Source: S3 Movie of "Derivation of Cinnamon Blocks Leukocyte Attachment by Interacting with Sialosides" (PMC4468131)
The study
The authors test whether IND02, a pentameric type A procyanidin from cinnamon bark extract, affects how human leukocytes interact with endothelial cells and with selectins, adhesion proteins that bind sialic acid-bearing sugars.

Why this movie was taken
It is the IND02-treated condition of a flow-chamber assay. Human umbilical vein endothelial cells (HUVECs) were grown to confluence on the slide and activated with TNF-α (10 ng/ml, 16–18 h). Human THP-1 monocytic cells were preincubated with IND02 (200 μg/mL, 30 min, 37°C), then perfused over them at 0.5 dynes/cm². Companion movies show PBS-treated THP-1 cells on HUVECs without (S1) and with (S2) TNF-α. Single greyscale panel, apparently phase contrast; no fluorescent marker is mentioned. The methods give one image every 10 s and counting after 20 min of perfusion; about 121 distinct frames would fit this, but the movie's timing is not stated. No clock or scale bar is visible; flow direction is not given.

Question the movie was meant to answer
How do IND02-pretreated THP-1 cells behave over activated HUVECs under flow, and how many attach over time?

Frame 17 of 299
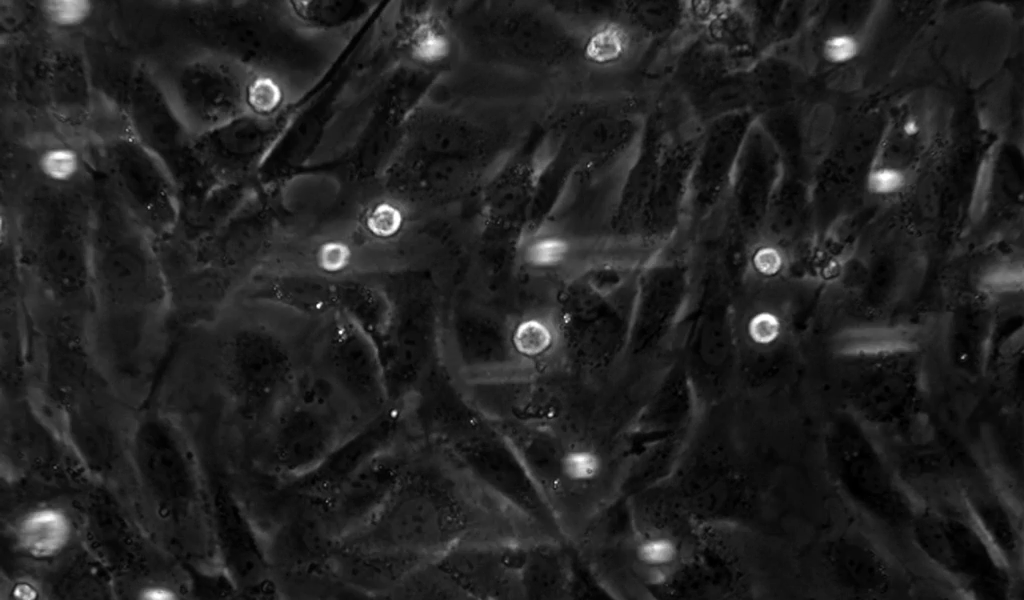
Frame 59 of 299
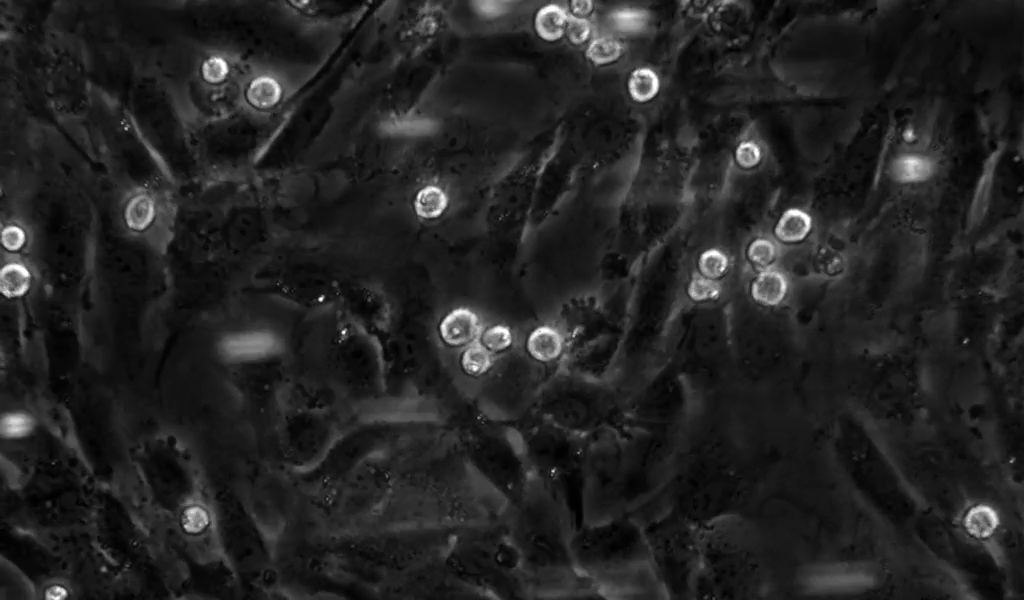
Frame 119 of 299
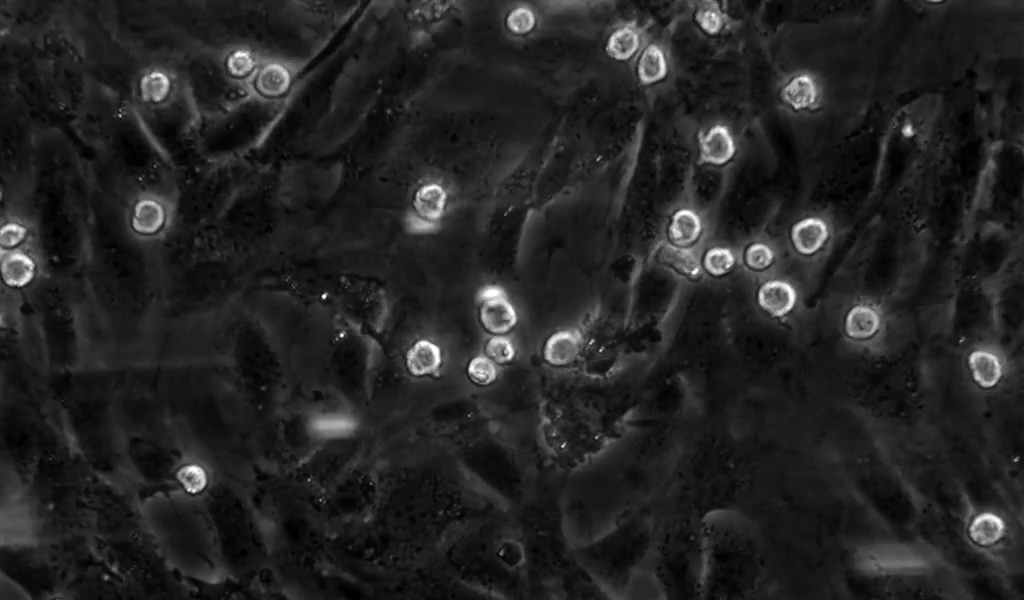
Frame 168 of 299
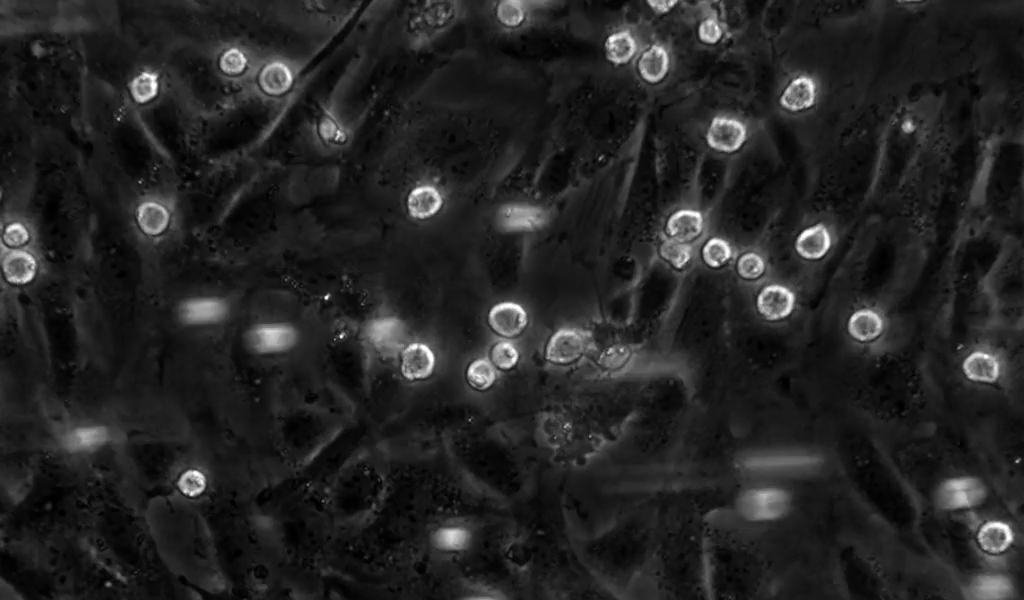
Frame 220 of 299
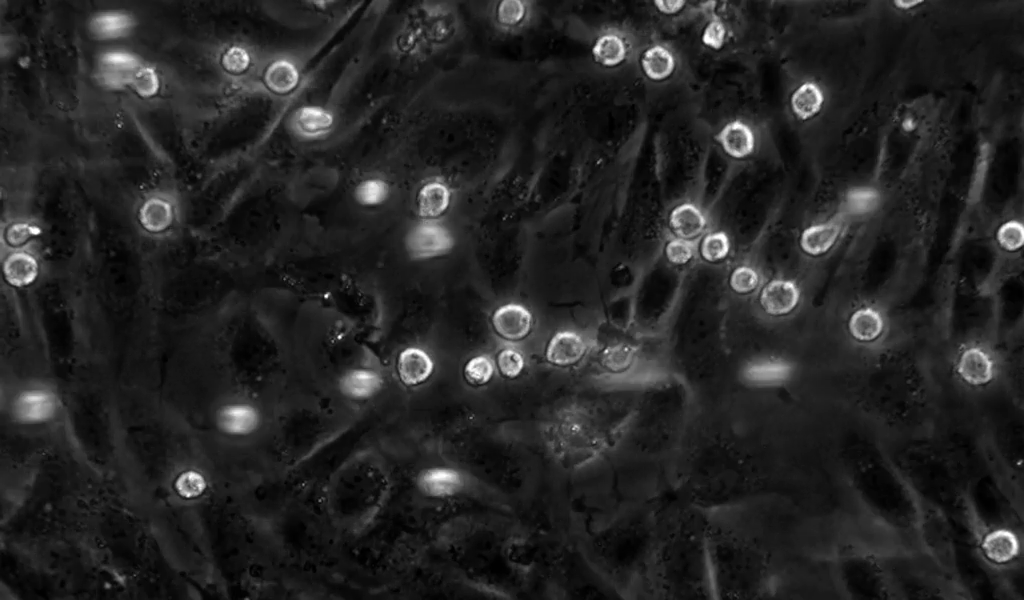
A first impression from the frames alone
Capture is fast, then nearly stops while supply continues and bound cells stay. Attachment rises from about 3 cells (frame 17) to about 23 (frame 59) and near 30 just after frame 100. It then barely grows, although dense surges (about frames 195, 212, 271) bring many more cells. Late contacts let go, but old ones hold. My earlier comparison gave the PBS/TNF movie fewer cells at frame 59 (about 14) but more at the end (40-45), so the treated field is biphasic rather than uniformly less adhesive. Possible causes: an adhesive minority of THP-1 cells that binds early; progressive masking of endothelial ligands by carried-over procyanidin; THP-1 cells losing competence in the reservoir; or early non-specific sticking, since procyanidins are multivalent protein binders. A single end-point count would hide this.

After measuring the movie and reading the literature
Early capture slows, with a recording break midway
In one movie, cinnamon-extract-treated monocytes stuck quickly to inflamed vessel cells and then almost stopped sticking while the one untreated control movie kept gaining cells, but a break in the recording and uneven cell delivery mean the extract cannot yet be called the cause.

The cause of this pattern cannot be tested with the available files: there is one IND02 field, no replicate, no matched delivery, no fresh-cell swap and no IND02 without TNF. What follows is what one movie shows.

Treated THP-1 cells attach as the first reader described. After removing repeated frames (121 images), tracked cells number 22 at frame 59, 31 at frame 109 and 33 at the end. The rate falls from 6.3 to 2.9 to 0.53 per minute. New tracks number 36 in the first 41 images and 12 in 65 later ones. Cells keep passing, so net gain per hundred transient objects drops from 5.4 to 0.3-0.8. The single PBS/TNF field starts slower, with about 14-15 true cells at frame 59 once six initial debris objects are allowed for, stalls around d20-55, then resumes at 2.6 per minute and ends near 45. New tracks there are 27 and then 42, no decline. Bound cells stay equally well in both (24 of 28 and 18 of 22), so retention is not a drug effect seen here.

The treated movie has a problem the controls lack. Between frames 111 and 114, bound cells jump a median 6 px instead of 1, endothelial texture changes abruptly, and a few cells are lost. Dense bursts recurring every six images fade afterwards and return out of phase. An interrupted or joined recording is the simplest reading of the jump; its length, and the pump as the source of bursts, are inferred. Delivery was therefore not matched between movies, despite a stated constant flow.

I first took this break to explain the stall. My own counts argue against that as a full account. Arrivals per ten images run 9, 13, 8, 6, 10, 4, 2, 1, 2, 2, 1, a gradual fall, with the 10 inflated by re-linking at the break; and the stall continues for about 70 images while bursts return. Yet the early slowing alone is weak (p=0.18 per time, 0.62 per median supply, 0.017 per passing object). I put interruption and unmatched delivery at about 40%, and run-down of an adhesive minority or of monocyte fitness at about 30%. A published cytotoxicity of the pentamer makes loss of fitness worth checking but was measured in a longer assay.

The paper plots only end points (Fig 1d). The nearest opened work, PMC6683170, plots attachment over time without procyanidin. What remains new is a declining curve in one field. Uninterrupted replicate runs with matched delivery and a mid-run cell swap would decide it.

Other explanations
(a) Run-down of an adhesive minority or of THP-1 fitness in the loop (about 30%). For: gradual fall in arrivals; falling gain per passing object; IND02 pentamer cytotoxic at 100 ug/ml in a longer assay (PMC5082894). Against: S2 does not run down; early slowing alone is not significant per time (22 vs 14, p=0.18) or per median supply (p=0.62), though it is per total passing objects (p=0.017). Viability of THP-1 was not shown.
(b) Ordinary field-to-field or run-to-run variation (about 15%). For: S2 also stalls at d20-55; n=1. Against: strong within-movie contrast. Crowding unlikely: 33 cells cover roughly 4% of the field (inference).
(c) Carried-over IND02 masking endothelial ligands (about 10%). For: IC50 5-32 ug/ml against selectin-sialyl-LeX; no THP-1 wash stated. Against: no direct test.
(d) Early non-specific sticking (about 5%). For: red-cell agglutination. Against: no TNF-free IND02 movie.

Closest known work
Nearest opened: PMC6683170, which plots leukocyte attachment to TNF-activated HUVEC over time under flow, n=4; same type of curve, no procyanidin, no capture per passing cell found. Source PMC4468131 (opened): same assay, end point only. Left as new: the declining capture curve in one IND02 field, without a cause. Others opened: PMC5385254, THP-1 over TNF-treated HUVEC, shear question, counts only in passages read; PMC5663538, selectin rolling persistence and antagonist sensitivity, no time-dependent loss found; PMC5082894, IND02 and gp120, pentamer cytotoxicity, no adhesion; PMC2754995, search terms gave no match. PMC5535856: abstract opening only, THP-1/HUVEC adhesion with proanthocyanidin metabolites.

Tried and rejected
Earlier draft corrected: 'artefact' and 'the stall begins exactly at the break' were too strong, because arrivals per 10 images decline gradually across it. My claim that S2 had 20 rather than 14 cells at frame 59 was wrong, as 6 were present at the start. First detectors counted texture and cell rims; replaced by the filled-ring tracker, which still includes some debris and edge objects in S2. A check gave no output. Frame repeats removed. Stage drift at the break rejected: shift at most 0.4 px vs 6 px cell movement. Change of frame interval: surge spacing is 6 images on both sides, but endothelial change per image is slower after the break by more than in the controls (lag 6: main 0.366 to 0.216, S2 0.252 to 0.176, S1 0.259 to 0.196), so a change of interval is not fully excluded. Streak shape shows no lasting speed change but is coarse. Transient-object counts are only a proxy for near-wall flux.

